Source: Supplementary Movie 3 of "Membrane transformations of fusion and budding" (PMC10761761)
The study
The authors review live super-resolution imaging of membrane shape changes during exocytosis and endocytosis, mainly in bovine adrenal chromaffin cells in primary culture.

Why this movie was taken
It follows one site on the bottom plasma membrane of a chromaffin cell stimulated with a 1-s depolarization. Images are STED microscopy in a single XZ plane (side view): cytosol above the membrane, a thin layer of bath solution and the coverslip (not visible) below. Green: PH-domain probe (PHG) binding PtdIns(4,5)P2 on the cytosol-facing leaflet of the plasma membrane. Red: Atto 532 (A532), a cell-impermeable dye in the bath; it enters spaces open to the outside and is strongly excited, so its signal in a compartment depends on exchange with the bath. Panels, top to bottom: green, red, merge. Frame width about 1.3 µm (unit symbol lost in the source text). No printed clock; frame interval and playback speed not available (the review gives 26-300 ms per image in general).

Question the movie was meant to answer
How do the shape of the membrane and its connection to the outside solution change over time at this site?

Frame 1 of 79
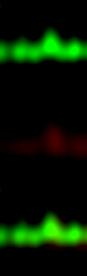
The plasma membrane at the base of this chromaffin cell is the surface where hormone-filled dense-core vesicles fuse and where membrane is retrieved. In these cells, depolarization opens voltage-gated calcium channels; calcium drives SNARE-mediated fusion, opening a pore that makes the vesicle an Ω-shaped pocket. Endocytosis can close such a pocket, or bend flat membrane into a dome (Λ), then an Ω, then a detached vesicle (O), with dynamin and actin-linked forces contributing. PHG outlines the PtdIns(4,5)P2-rich cytosolic leaflet, while A532 tests whether the enclosed space communicates with the bath. The experiment can therefore separate a change of shape from a change in connection: an isolated compartment should lose A532 signal as trapped dye bleaches without replacement, while its PHG outline may persist.

Here the membrane is already bent: PHG follows a broad-based peak rising roughly 200 nm into the cytosol, without a resolved neck or lumen. Weak A532 signal extends into the same peak, continuous with the thin bath layer, so its interior is probably open to the outside. This resembles a shallow Λ-shaped pit, but one frame cannot tell whether it is a forming endocytic pit, the remnant of a fused vesicle, or a standing membrane fold; blur could also hide a narrow neck.

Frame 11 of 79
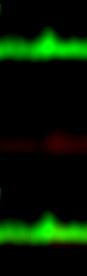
The pit neither grows into an Ω nor flattens over this interval: PHG still traces a peak of nearly the same height, slightly slimmer at its tip, so something is holding this PtdIns(4,5)P2-rich membrane bent. What changes is the bath-accessible space beneath it. A532 retreats gradually from the upper part of the peak and becomes a low, broad mound, centred to one side of the PHG tip but still continuous with the bath layer. That weakens my earlier reading that bath solution fills the whole peak. The upper cleft has probably narrowed below what STED resolves or shifted partly out of the imaged plane. Fission is not shown, because no separate lumen is visible that could trap dye.

In the flanking membrane, the PHG clumps fade into a more even band. This could be small folds relaxing or PtdIns(4,5)P2 and its probe redistributing laterally; the side view cannot separate these, and neither needs fusion or endocytosis.

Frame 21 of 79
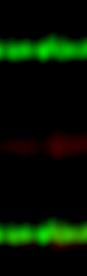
The membrane opens from a narrow peak into a broader, shallow Λ-shaped dome, then loses height without closing off. The peak first leans, and its PHG signal separates into two limbs, a bright steep one and a weaker sloping one, joined at a faint apex. A532 lies between and beneath the limbs, still continuous with the bath, so the dome is an open invagination. This corrects my earlier note: the off-centre A532 probably marked a cavity under the weaker flank, not a narrowed cleft in the peak.

The widening is gradual, whereas most of the apex's drop comes late, leaving a low swelling. The inward pull holding the membrane up, perhaps actin-linked, may have weakened against membrane tension, although a shift of the pit out of the imaged plane would look similar. A532 persists and brightens slightly, which argues against fission. The dimmer PHG of the bright limb could reflect less folded membrane, PtdIns(4,5)P2 spreading or bleaching.

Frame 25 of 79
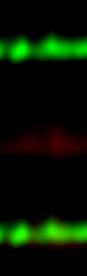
The membrane does not finish flattening; it reorganizes and begins to bend at two neighbouring places. PHG first fades from the base of the former steep limb and strengthens at its apex, leaving a small upright bump. Meanwhile, PHG in the flanking membrane condenses steadily into a compact bright clump, roughly 450 nm away, that starts to rise on its inner side. Bleaching cannot produce this brightening, so it was not the only influence on PHG; membrane folding up edge-on, or PtdIns(4,5)P2 gathering, is more likely.

A532 changes later and more abruptly: the gap in its layer persists until the last step, when dye appears beneath the dim PHG stretch between clump and bump and also reaches higher around the bump. The membrane there has probably lifted, admitting bath solution, which could be the start of a new dome. Vesicle fusion could also add A532 suddenly, but there is no bright, round dye-filled pocket, and a shift in the imaged plane remains possible.

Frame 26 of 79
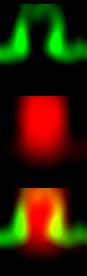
The membrane now encloses a deep pocket wide open to the bath, most likely a dense-core vesicle that has fused and widened its pore. In one step, the PHG band between the former clump and bump is replaced by two tall limbs in nearly the same positions, about 500 nm apart, joined by a faint arch. A532 fills the pocket brightly and reaches the bath through a gap of roughly 250 nm.

PHG is strongest at the base and fades toward the arch, as expected if PtdIns(4,5)P2 and its probe spread from plasma membrane into vesicle membrane that initially lacked them. Endocytic bending would probably show intermediates, but rapid infolding, reopening of an unlabelled compartment, or a time gap or cut between frames remains possible. The earlier clump and bump may have marked the edges of this site rather than two independent bends; with A532 between them, they may have preceded its opening.

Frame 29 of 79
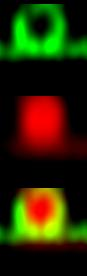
The cell is squeezing shut the base of the pocket while its chamber stays expanded. The wide mouth persists for one frame, then in a single step the PHG limbs bend inward and nearly meet, making an Ω-like ring around a rounded lumen. The last frame adds slight tightening as PHG brightens beside a faint notch at the base. In chromaffin cells, dynamin can constrict fusion pores from as wide as about 490 nm to closure (PMC9237132), so dynamin-driven constriction is likely, though dynamin is not labelled here.

A532 loses its broad bulge through the mouth and dims slightly, but the lumen remains bright. The mouth has therefore become narrower than PHG can resolve, yet fission is not established: dye may still exchange through a small pore, or be newly trapped and just starting to bleach.

The arch gains PHG, as continued PtdIns(4,5)P2 spread into vesicle membrane would predict. Constriction alone does not tell fusion from endocytosis, because a Λ-to-Ω change ends in the same shape. The pocket's sudden appearance still favours fusion, and the movie's legend names the event close-fusion (kiss-and-run), so this step is best read as a large fusion pore narrowing.

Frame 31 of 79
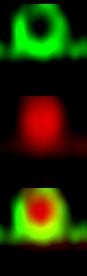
The pocket's base closes over, and its lumen probably begins to lose exchange with the bath. PHG first bridges the notch while the lumen still tapers toward it, then the taper rounds off, leaving a complete Ω- or O-like ring with a thick floor. That floor probably contains the pocket's underside and the plasma membrane, too close together to resolve, so the outline alone cannot distinguish fission from a tiny remaining pore.

A532 provides the functional clue: its luminal signal falls at each step while the thin bath layer stays nearly constant. Bleaching of trapped dye without replacement would do this, extending the slight dimming noted earlier. Drift out of the imaged plane is less likely because the PHG ring holds and its arch brightens, although a slightly smaller lumen could contribute. Closure to bath exchange is therefore now favoured over an open pore, but the lumen is still bright, so continued loss of A532 is needed to secure it.

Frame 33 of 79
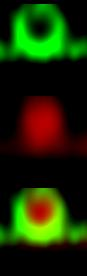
The pocket now behaves as a compartment cut off from the bath. A532 in its lumen falls at each of the two steps, to roughly four-fifths of its earlier level, while the faint bath layer beneath hardly changes. The dark lumen also narrows by up to about a fifth, mainly from the roof, but the dye dims in its core as well, so shrinkage, which I had allowed for, is unlikely to be the main cause. Trapped dye bleaching without replacement fits best, meaning any remaining pore is probably too narrow for A532. In this preparation, closure identified by such dimming also shielded the vesicle interior from bath acid (PMC9237132). Full membrane fission is still not shown, because the ring sits on the plasma membrane with no resolvable gap and has not moved inward.

PHG strengthens along the weaker flank near the floor, making the base more symmetrical, probably as PtdIns(4,5)P2 evens out or membrane gathers there. The arch, however, stops brightening and dims slightly, so spread into it has not continued. Local lipid breakdown or slight tilt could contribute.

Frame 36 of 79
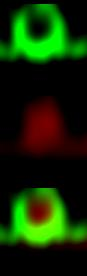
The sealed pocket keeps losing its trapped dye while its membrane holds its shape, which makes closure to the bath much more secure. Luminal A532 falls at every step, to roughly three-fifths of its level at the start of this interval. The thin bath layer holds on its brighter flank for the first two steps and dips by about a quarter only in the last, so a general dimming could contribute there but not to the earlier loss. The PHG ring keeps its outline and its dark lumen widens slightly, so neither collapse nor marked drift out of the imaged plane explains the loss. An open pore would let the bath replenish bleached dye; this steady decline instead fits a closed compartment being bleached by the excitation light. Re-acidification is a less likely cause, because Atto 532 is known to be largely pH-insensitive.

A532 fades first at one upper shoulder, where the PHG arch is also weakest, perhaps because the chamber tilts or narrows slightly there. The opposite shoulder regains some PHG while the middle of the arch dims slightly, so the arch is fluctuating rather than steadily losing PtdIns(4,5)P2. The pocket still rests on the plasma membrane, leaving physical detachment unproven.

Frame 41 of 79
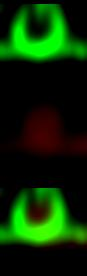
The sealed pocket keeps bleaching its trapped A532, which falls at every step to roughly two-fifths of its level at the start of this interval, with no recovery that would suggest a reopened pore. The bath layer thins beneath one flank but holds on the other, so general dye loss is an unlikely cause.

The chamber now also changes shape, so bleaching may not explain all of the loss. PHG extends down from the arch as a tongue into the upper lumen, while A532 retreats from the top and becomes relatively strongest near the floor. The roof is probably indenting or folding, perhaps under actin-linked force or as the chamber loses volume, though a tilted roof entering the imaged plane would look similar. Dimming alone exaggerates the dye's retreat, but would not add PHG.

The floor's underside smooths into the flanking plasma membrane, as if the former neck region is flattening. The pocket remains seated there, so closure still comes without visible detachment.

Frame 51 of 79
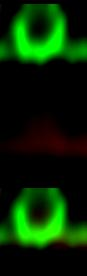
The closed pocket has now lost nearly all of its trapped A532, while its membrane persists as a PHG-lined chamber. The luminal dye fades overall to a faint trace, and what remains is mostly a low mound merging with the bath layer, probably blur from dye beneath the floor. The fall is interrupted once: near mid-interval a weak A532 signal reappears along one upper side of the lumen, then fades again within a few frames. It reaches well under a tenth of the signal seen when the pocket was open, so a slight tilt of the section is more likely than a reopened pore, though a brief leak is not excluded. Bath A532 meanwhile persists and even spreads under the flank where it had thinned, so dye was available but did not refill the lumen in any lasting way. This is the strongest evidence yet for closure to bath exchange.

The roof indentation I suggested earlier does not progress: the PHG tongue broadens into a diffuse haze, then largely clears, reopening a tall, dark lumen. Collapse or lasting volume loss is therefore unlikely; a transient fold or tilted roof entering the imaged plane fits better. PHG dims along the arch, perhaps through PtdIns(4,5)P2 loss, bleaching or tilt. The pocket remains seated on the plasma membrane, without visible detachment.

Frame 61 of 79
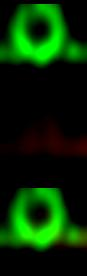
The closed chamber stays cut off from the bath but abruptly takes a more compact, rounder profile. PHG first strengthens gradually along one shoulder. Then, in a single step just before the end of the interval, the roof fills in, the lumen loses about a quarter of its area, and the floor folds into a shallow V with a weak PHG seam. In that same step PHG in one flanking membrane drops by roughly 70 nm, so a tilt or shift of the imaged section is at least as likely as roof membrane moving inward through actin-linked force or loss of volume. My earlier judgement that lasting shrinkage was unlikely is less secure but not overturned, and the roof meets the image edge, so total height cannot be judged.

A532 stays at a faint trace, is dimmest between two low peaks near the seam, and does not refill the lumen, which argues against a reopened pore. In the flanking plasma membrane, PHG gathers into a small clump, perhaps a local fold or PtdIns(4,5)P2 patch. The chamber remains seated without visible detachment.

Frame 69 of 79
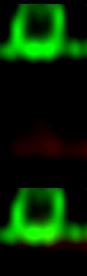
The closed chamber re-expands instead of staying compact, and it still takes up no dye from the bath. Its lumen widens and lengthens gradually from a small circle into a tall, flat-bottomed space, while the PHG roof thins and the side walls become narrower and, late on, brighter. My earlier suspicion of lasting shrinkage is therefore weakened: the compact shape was reversible, so the chamber either flexes under changing cytoskeletal or osmotic forces or tilts through the imaged plane. The roof now lies faintly at the image edge, so true volume cannot be judged.

The floor's V flattens early and its weak PHG seam fills in, leaving a thick continuous base. As the floor's underside lifts, A532's two low peaks merge into a broad mound beneath it, probably because bath solution re-enters the gap above the coverslip. The enlarged lumen remains nearly dark, so the seam was probably not a reopened pore. The chamber still sits on the plasma membrane, without visible detachment.

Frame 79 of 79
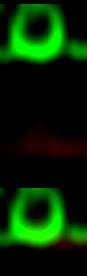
The closed chamber becomes rounder while staying large, and ends the movie as a PHG-lined, O-like profile still seated on the plasma membrane. Its flat floor curves gradually into a thick cup while PHG fills in the roof and one upper shoulder; the lumen passes through a slanted oval, then becomes nearly round. Its area ends only slightly below that at the start of this interval and well above its earlier compact state. This argues against progressive shrinkage and fits flexing, or tilt through the imaged plane.

A532 beneath the floor evens out toward the neighbouring bath layer, probably as the bulging floor narrows the gap above the coverslip. The lumen gains no dye, so the functional seal holds to the end. PHG weakens where the chamber meets one flanking membrane, but a similar gap appeared earlier, so this is not evidence of detachment.

Overall, a wide-open pocket appeared in one step, narrowed at its base and closed to the bath while staying large. This matches the close-fusion (kiss-and-run) that the movie's legend names: a fused vesicle whose large pore closes again. Vesicle cargo is not labelled, so the fusion is inferred from shape, speed and dye entry, and movement into the cytosol is never seen.

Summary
In chromaffin cells, a vesicle can fuse, open a wide pore to the bath and then close that pore again (close-fusion, or kiss-and-run), which is how this movie's legend classes the event. PHG reports PtdIns(4,5)P2-rich membrane; A532 reports exchange with the bath. At frames 1–25, the membrane formed only shallow, open bends: a peak, a low dome, then a small bump beside a PHG clump. Between frames 25 and 26, a deep, dye-filled pocket appeared in one step, its mouth about 250 nm wide. At frame 28 its base narrowed in one step to below what PHG resolves, probably through dynamin, which is not labelled. PHG completed the floor by frame 31. Luminal A532 then declined to a faint trace by frame 51, with one small, brief rise near frames 46–48, while bath dye persisted: trapped dye was bleaching without replacement. The decline has a time constant of about 6 frames; if the 1.5–3.5 s bleaching constant given for this method (PMC9237132) applies, each frame lasts very roughly 0.25–0.6 s. The chamber then turned compact in one step at frame 60, grew tall by about frame 70 and ended rounder but still large, nearly dye-free and seated on the plasma membrane.

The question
The movie answers most of it. A pocket open to the bath (frame 26) became Ω-like (frames 28–29), then a complete ring (frame 31), and lost A532 while its chamber stayed large (frames 31–51). The group's open-pore fusion movie (enlarge-fusion) keeps its A532 bright even though its pore is too narrow to see, so the loss here reports closure rather than mere narrowing. In this preparation, closure identified by such dimming also shielded the vesicle interior from bath acid (PMC9237132), which makes a small remaining pore unlikely. Neither a gap beneath the chamber nor inward movement is seen, so physical detachment is unproven. The one-step appearance (frames 25–26) supports fusion: the enlarge-fusion pocket also appears in one step, whereas the flat-to-round endocytic movie passes through many intermediates. Cargo is unlabelled, so fusion is inferred.

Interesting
First, the chamber keeps PHG through frame 79. This is usual for closed pockets in these cells, where PHG persists or fades later than the dye (PMC11166961). Yet depolarization is reported to convert PtdIns(4,5)P2 to PtdIns4P, which promotes dynamin-driven pore closure (PMC12526769), while here PHG at the base brightens as the mouth closes. Membrane folding may hide a local lipid change; confidence is low. Imaging PtdIns4P and dynamin together at the base would test this.

Second, the compact profile at frame 60 appears in one step, together with a shift of the flanking membrane, whereas the later widening is more gradual. The first is probably tilt or a shift of the section; the second could be real flexing under actin or osmotic forces. Confidence is low. Fast volumetric STED with actin inhibition or osmotic steps would test this.

Third, PHG condensed into a clump by frame 25, near where one limb of the pocket then rose. A PtdIns(4,5)P2-rich patch may mark or prepare the site. With one event, confidence is low. Aligning many events in time with a vesicle-cargo label and a general membrane dye would test this and confirm the pocket's origin.

